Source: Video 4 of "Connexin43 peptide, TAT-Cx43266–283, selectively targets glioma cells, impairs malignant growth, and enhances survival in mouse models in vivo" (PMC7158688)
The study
The authors work with TAT-Cx43(266–283), a peptide made of amino acids 266–283 of the gap junction protein connexin43 fused to the cell-penetrating TAT sequence. It was designed to inhibit the kinase c-Src. They test it on glioma cells, on normal brain cells (neurons and astrocytes) and in mouse models of glioma.

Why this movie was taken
It is part of the tests of the peptide on normal brain cells. Primary rat neurons were plated at 100,000 cells/cm2 and cultured with 50 µM TAT-Cx43(266–283). Companion movies show untreated neurons (Movie 2) and neurons with 50 µM TAT alone (Movie 3). Single panel, phase contrast, grey scale, no fluorescent marker; the black bands at the left and right are empty borders. Filmed for 48 h, so roughly 10 min per distinct frame if evenly spaced (calculated, not stated). No clock or scale bar is visible in the first and last frames.

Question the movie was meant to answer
How do primary neurons behave and change over two days in the presence of the peptide, for comparison with the untreated and TAT-only cultures?

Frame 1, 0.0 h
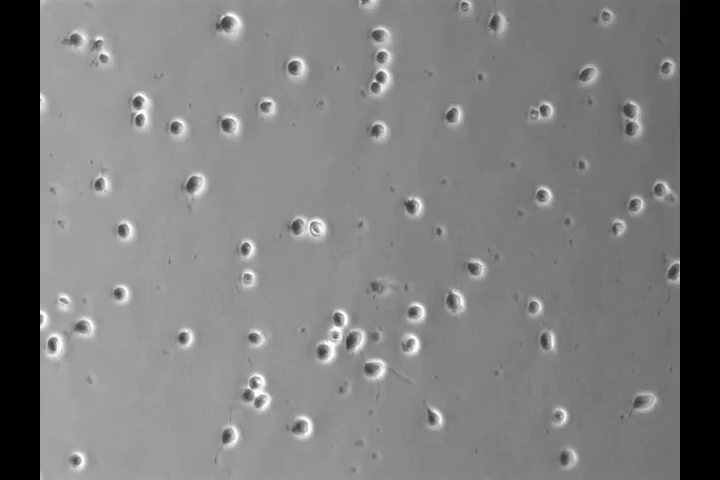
These neurons are rebuilding themselves after dissociation, and most are still at the earliest stage: rounded cell bodies, well separated, with phase halos that show they are thick and barely spread. Dissociation strips neurons of their axons and dendrites. In culture they normally attach, push out actin-rich protrusions, and consolidate some into microtubule-filled neurites led by growth cones; one neurite usually becomes the axon, and the network that forms later supports survival.

A minority have already begun. One neuron near the central cluster has sent out at least two thin processes, another near the lower edge has one from each opposite pole, and a few are tapering into a single short neurite. The cells have therefore probably been plated for hours at most, though the time is not given. A few small, ring-like bodies and a flat, granular remnant are probably cells damaged during preparation, so some loss predates anything the movie can show.

The experiment probes whether 50 µM of the peptide harms this programme. In other work, Src-family kinases link adhesion receptors to the growth-cone cytoskeleton, so inhibiting c-Src could plausibly slow outgrowth or reduce survival. This frame sets the baseline; separating peptide effects from those of TAT or culture needs the companion movies.

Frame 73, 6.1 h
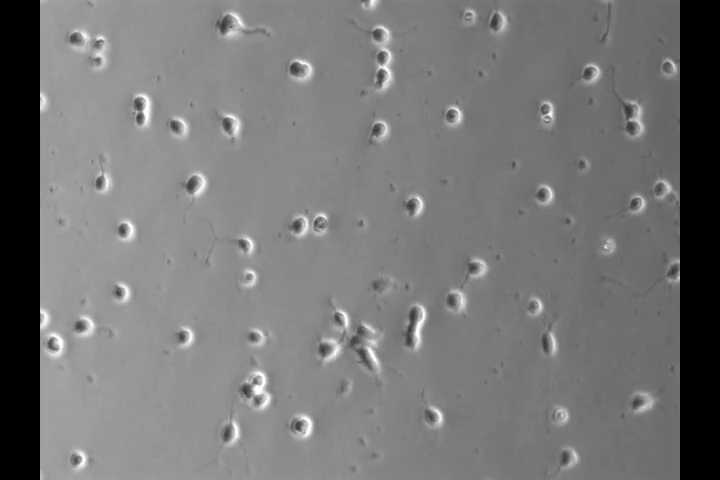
The neurons are polymerising new neurites and, in places, pulling their cell bodies together, so 50 µM peptide does not block outgrowth in these first six hours. The neuron left of centre lengthens a short stub into a thin, curving process several cell bodies long, which now meets or crosses a new process from a neighbour. The neuron at the right edge has grown a similarly long process, and one near the upper middle has two from opposite poles.

Growth is selective and reversible: many neurons remain round, and the lower-right neuron has lost its early process. Near the centre, the neuron with two processes joins the adjacent cluster by about 2 h. Its thin trailing process and a stub from the neuron below nearly bridge the gap between them at 4 h, but by 5.5 h only short pieces remain at each end, so the contact probably failed to stabilise. Two nearby cell bodies come together between 5.0 and 5.5 h. Adhesion plus actomyosin tension could explain such gathering.

One round cell at upper left disappears by 2 h, probably by detaching. A few others become pale and ring-like, which may mean degeneration or only weak attachment; this movie alone cannot tie either to the peptide.

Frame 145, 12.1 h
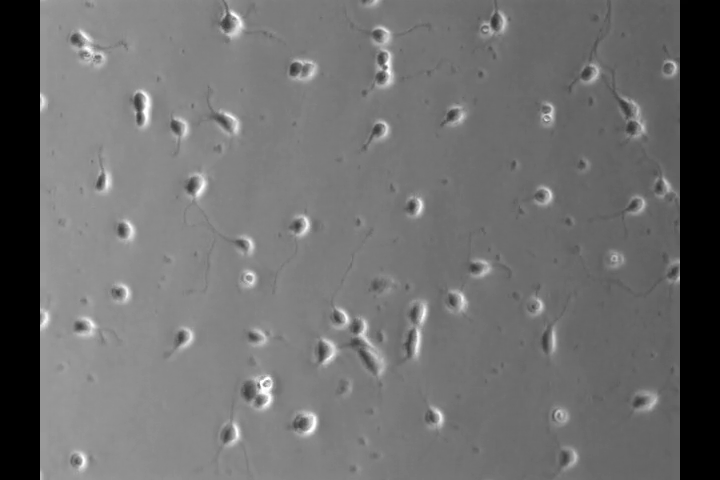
More neurons are now breaking symmetry, with single processes outgrowing the rest. This resembles the start of axon specification, though no marker confirms it. In the central cluster, the uppermost neuron drives a short stub out to several cell-body lengths, mostly between 6 and 9 h, then advances slowly. A neuron above it also starts a process at about 7 h that is long by 9 h. Such bursts probably reflect growth-cone adhesion with microtubules filling in behind, later slowed by weaker traction or limited supply. Several formerly round cells now taper into short neurites.

The network is also starting to connect: at upper right, a process from beyond the field reaches a neuron's soma by about 8 h and stays in contact, which does not show a synapse.

Loss continues alongside. The granular, ring-like neighbour of the second growing neuron disappears between 11 and 12 h, probably by detaching, and a few others become ring-like. Outgrowth therefore persists at 50 µM peptide; only the controls can show whether its rate or the cell loss is altered.

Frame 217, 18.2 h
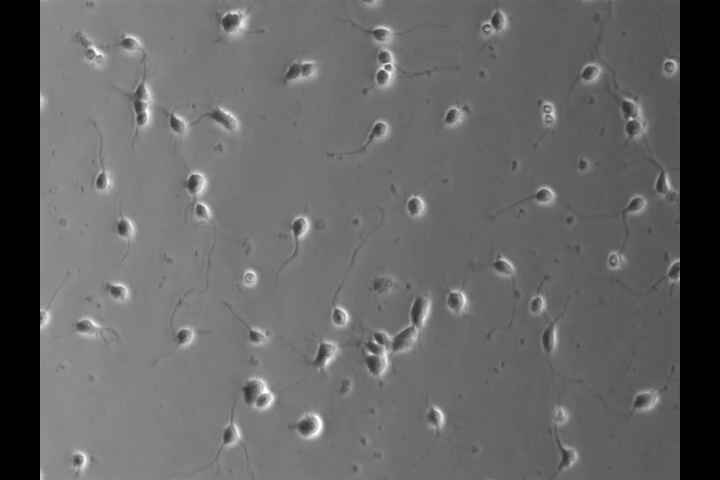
The neurons are now migrating as well as extending, with several cell bodies moving along processes. Left of centre, the smaller neuron holds position until about 15 h, then is drawn rapidly along the link to its partner and lies beside it by 18 h. At upper left, another advances along its long process after 17 h, leaving ring-like bodies behind. This resembles somal translocation, probably actomyosin pulling on microtubules coupled to the nucleus. Centrally, a process bridges two groups by 14 h, and they then gather into a chain.

Polarity remains plastic: the neuron left of the central cluster loses one process and lengthens another on its opposite side. Elsewhere, long neurites thicken near the soma, consistent with microtubule consolidation.

The ring-like body of the lower-left cluster lies loose several cell widths away at 15.1 h and is gone by 16 h, so it has detached. A ring-like look does not always mean death, however: at right, one rounded, ring-like cell with a stub at 13 h now carries a bent process of its own, whereas a second ring-like body nearby is merely reached, by about 17 h, by a process from the neuron above it. Motility and outgrowth persist with peptide.

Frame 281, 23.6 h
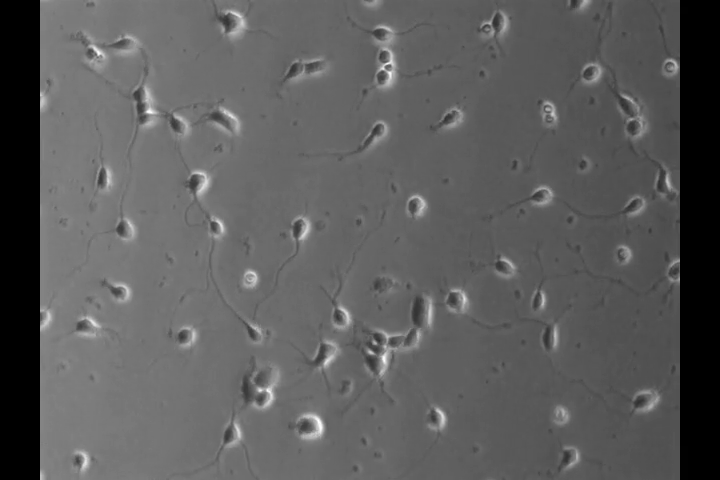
The neurons are turning scattered outgrowth into connections, but the somata on those links shuttle instead of settling. Left of centre, the lower neuron's process meets one from the neuron above by about 20.5 h and the link thickens; the smaller soma that had joined its partner slides back out along it by about 21.5 h. A third neuron's process reaches the lower soma at about 22 h. At about 22.3 h that soma jumps one to two cell lengths back along the link, leaving granular remnants and the third process at the vacated site, and returns to its old place by 23.6 h. Such reversals suggest contractile tension working against weak, renewable adhesion. The upper neuron's other long branch fades near 21 h but can be traced again by 23 h.

On the far left, a long process now joins the upper group to the neuron below. None of this shows synapses. The long-process neuron beside the central cluster thickens near its base at 19–20 h, then carries a side branch, perhaps after local actin accumulation.

In the central and lower-left clusters, single large bodies resolve into two, either overlapping cells separating or a progenitor dividing.

At right, a ring-like body loses its link from the neuron above between 22 and 23 h and stays round. The once ring-like cell beside it keeps its own process, which meets one from the right-edge neuron by 23 h. With peptide present, outgrowth and remodelling continue.

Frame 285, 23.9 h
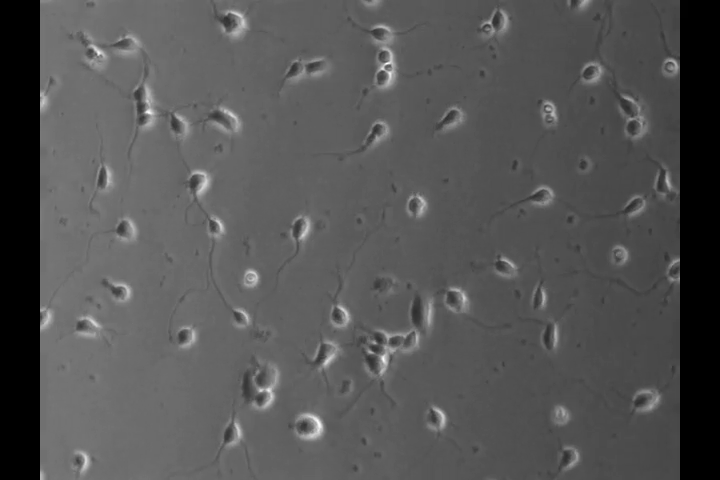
The lower neuron of the linked pair left of centre is being drawn back along the process to its partner for the second time in under two hours, having reached its distal site only at about 23.6 h. Until about 23.7 h its soma is stretched to a taper; it then slides roughly one cell body-length, fastest just before 23.9 h, and rounds up. Granular material stays behind at the vacated site, where the third neuron's process also remains faintly visible. The link shortens without breaking, which suggests that tension, probably from actomyosin, repeatedly overcomes an adhesion that does not mature; the same swing at 22.3 h makes a one-off injury unlikely.

At far left, the lower half of the long link from the upper group to the neuron below fades by 23.8 h. The illumination drops abruptly just then and another thin process nearby dims too, so retraction or breakage cannot be concluded.

Elsewhere somata and thick processes hold their places, with no visible culture-wide collapse; this movie alone cannot attribute the local change to the peptide.

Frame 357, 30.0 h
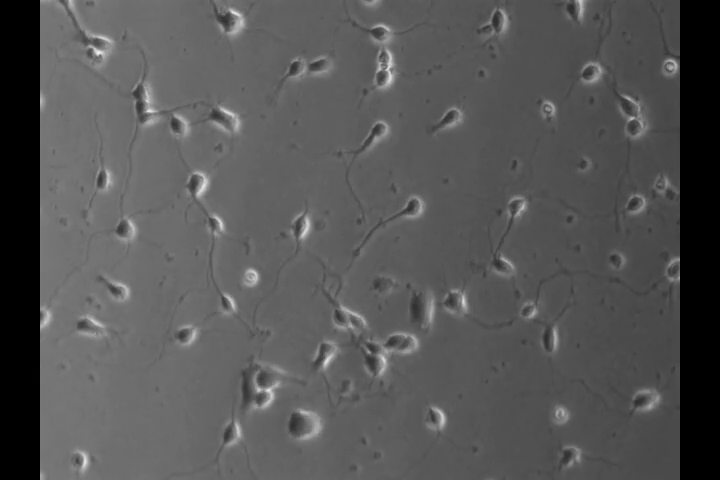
The neurons are still being recruited into the network, and their cell bodies move both ways along its links, suggesting a tug-of-war between actomyosin pull and adhesion. A neuron above the central cluster, round until about 26 h, polarises where a neighbour's process had approached, and by 30 h has a thick neurite along that route, probably guided by contact. One cell leaves the cluster and joins the long-process neuron beside it by 28 h.

To the right, the small, once ring-like neuron slides along a link toward its partner until 28 h, then returns by 30 h as a process from the right-edge neuron reaches it. The lower neuron left of centre swings out and back more than once before retreating again from about 28.5 h, so its withdrawal at 23.9 h was one cycle of a reversible motion. Another neuron swaps its long process for a link to the neuron below after 28 h. The far-left link is again traceable to the neuron below from about 24.5 h, so its fading did not mark a permanent break.

At far right, a tapered neuron turns granular at about 25.5 h and is in fragments by 26 h, probably dying. Loss therefore continues alongside growth, with its cause unresolved from this movie alone.

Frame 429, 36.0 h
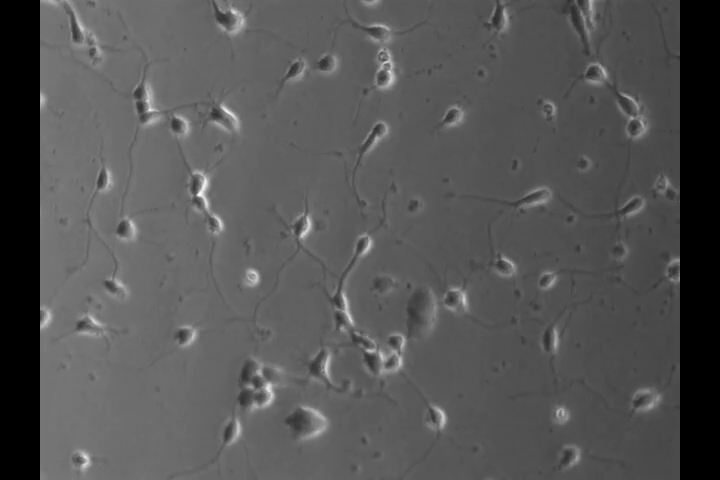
The neurons are now following their own neurites, with cell bodies translocating along paths their processes have already laid. Above the central cluster, the newly polarised neuron's thick neurite reaches the group by about 32 h. Its soma stays put until 33 h, then advances to 36 h, stretching and leaving a thin trailing process. This order resembles the two-step saltatory migration of other neurons, in which leading-process extension is followed by movement of the cell body, with actomyosin and dynein contributing to nucleokinesis (PMC7490296).

Left of centre, the lower neuron runs several cell lengths up its link between 33 and 34.3 h, and by 36 h three somata form a compact chain.

Links keep turning over. To the right, a neuron thins its connection to a partner, moves away by 32 h and grows a long process in another direction. Nearby, a small neuron releases its leftward link by 34 h. The cluster gains a link to the lower-edge neuron.

Other cells spread instead of extending neurites: the dark elongated cell right of the cluster and the large round cell below it flatten between about 31 and 36 h, so the culture is probably not purely neuronal.

A ring-like body at far right vanishes by 34 h, probably detached. Motility and polarity thus persist with peptide after 36 h.

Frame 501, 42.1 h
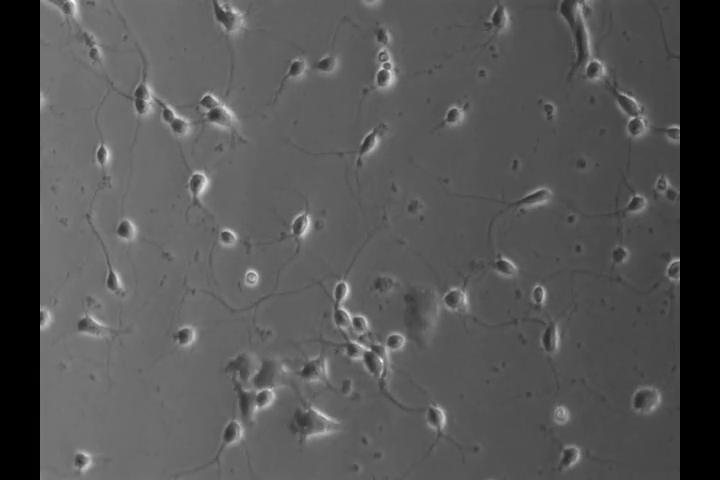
The neurons are sorting into groups while their somata still travel between them. Above the central cluster, the migrating neuron keeps advancing, reaching the group by about 39–41 h while keeping its trailing process, which supports the nucleokinesis reading. At upper left, somata appear along the links to neighbours after 39 h. At far right, an incoming cell touches the chain at about 40 h, then backs away but keeps a connecting process.

Left of centre, the lowest neuron leaves its chain by about 40 h as a process from the neuron to its right approaches, probably because the new contact shifts the balance of pull.

An established neuron is lost within an hour: the bipolar cell at upper middle breaks its connections and shortens both processes from about 40.3 h, is a smooth sphere at 41.0 h and only a small shrunken remnant at 41.2 h. Loss of anchorage or death under way would each fit the rounding, but the abrupt collapse points to death. The large process-bearing cell at lower right is round by 42 h, perhaps through detachment, stress or mitotic rounding.

Beside the lower-left cluster, cells flatten into broad, granular sheets, more like glia than neurons. Motility continues with peptide.

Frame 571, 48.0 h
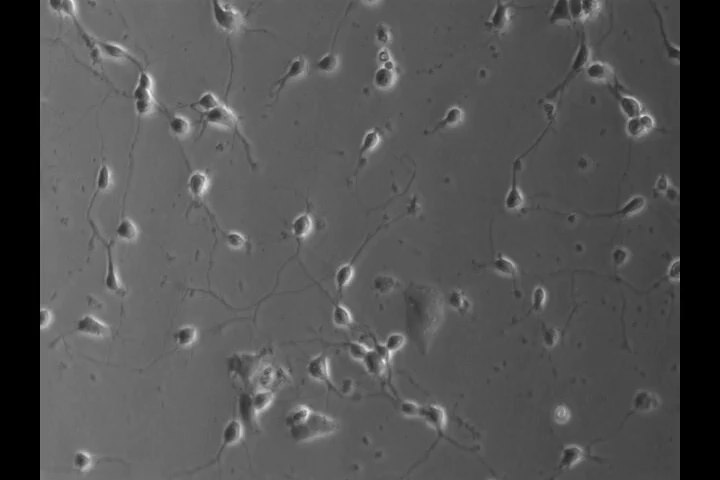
Individual neurons are now shuttling between groups along the neurite tracks that join them. Below the central cluster, a soma enters the thick link to the lower-edge neuron at about 44–45 h and is almost beside that neuron by 46 h. Such gliding probably combines adhesion to the fascicle with microtubule and actomyosin forces. The uppermost neuron leaves the opposite way by 47 h, behind a thickened leading process. At upper left, a small soma travels down a link by 44 h, then apparently returns. At right, a neuron drops its leftward process and extends another upward by 45 h, linking to the upper group by 48 h.

Loss is more evident: the neuron right of the cluster collapses into granular remains by 44 h, another to its right rounds and shrinks, and a flattened cell of the lower-left cluster draws in at 43 h to a swollen, vacuolated mass. The cell that rounded at lower right shrinks by 43 h without dividing.

By contrast, the large spread cell below the cluster rounds up at 44.4 h, briefly shows a cleft between two lobes and flattens again by 45 h; two outlines then separate, one rounding by 46 h. This resembles a division, as a glial cell or progenitor could undergo, but overlapping cells parting would look similar.

Growth and motility persist for 48 h with peptide. Late granular collapse also occurs in the untreated and TAT-only companion cultures, so it is not peculiar to the peptide.

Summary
Dissociated neurons rebuild polarity by extending actin-driven growth cones, filling processes with microtubules and stabilising only some contacts. At 0 h most were round, and a few had short processes. By 6–12 h many had neurites, often with one outgrowing the rest, as expected for early axon specification, though no marker confirms it. From about 15 h somata moved along processes, and by 24 h links joined neighbours while others were dropped. Between 30 and 36 h a neuron above the central cluster followed its own thick neurite, probably by nucleokinesis. By 42–48 h somata travelled between groups along shared tracks, and several groups were linked over long distances.

Growth was never uniform: processes retracted, some cells stayed round, and cells were lost throughout, including previously polarised neurons late on. A few cells flattened into glia-like sheets. Actomyosin tension against adhesion probably explains much of the motion, but neither forces nor synapses were measured.

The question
With 50 µM peptide, many neurons attach, polarise, extend neurites, migrate and form contacts over two days. The 0, 12.1, 23.9, 36.0 and 48.0 h frames show this clearly, so the peptide does not abolish outgrowth or cause wholesale death. Loss is nevertheless real: by 48 h the neuron right of the central cluster is granular remains, and others at right have shrunk.

The companion movies follow the same course: round cells at the start, long neurites by 24 h, linked groups with glia-like flattened cells by 36–48 h, and process-bearing somata turning granular in the last hours. Neither outgrowth nor late loss is therefore peculiar to the peptide, and no gross toxicity stands out. In other work from this field, the peptide did not significantly alter kainate-induced death of neurons cultured without astrocytes, but protected neurons grown with them (PMC5737028). One field per condition cannot show that growth or survival is equal; that needs counts with replicates. c-Src activity is not visible here.

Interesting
Somata moved both ways along neurites: the lower neuron left of centre withdrew at 22.3 h, returned by 23.6 h, withdrew again at 23.9 h, swung several more times, then ran up its link at 33–34 h. This suggests a shifting balance of pull and adhesion. The motion is certain, the mechanism a guess; test it with nuclear and microtubule reporters, myosin II or dynein inhibition, and cutting links.

A large cell below the central cluster stayed round for 24 h, spread by 36 h, then rounded at 44.4 h, showed a brief cleft and respread as what look like two cells. Another right of the cluster became a broad sheet. They may be glia or progenitors, one of them dividing. I am confident of the spreading and rounding, not the identity or division; stain for GFAP, nestin, βIII-tubulin and a mitotic marker.

Late losses included neurons with established processes; the upper-middle bipolar neuron shortened both, rounded and collapsed to a shrunken remnant between 40.3 and 41.2 h. Because controls lose such cells too, weak trophic support or culture and imaging stress are likely contributors, but a peptide contribution is not excluded; track contacts against survival with caspase and viability dyes in all three conditions.

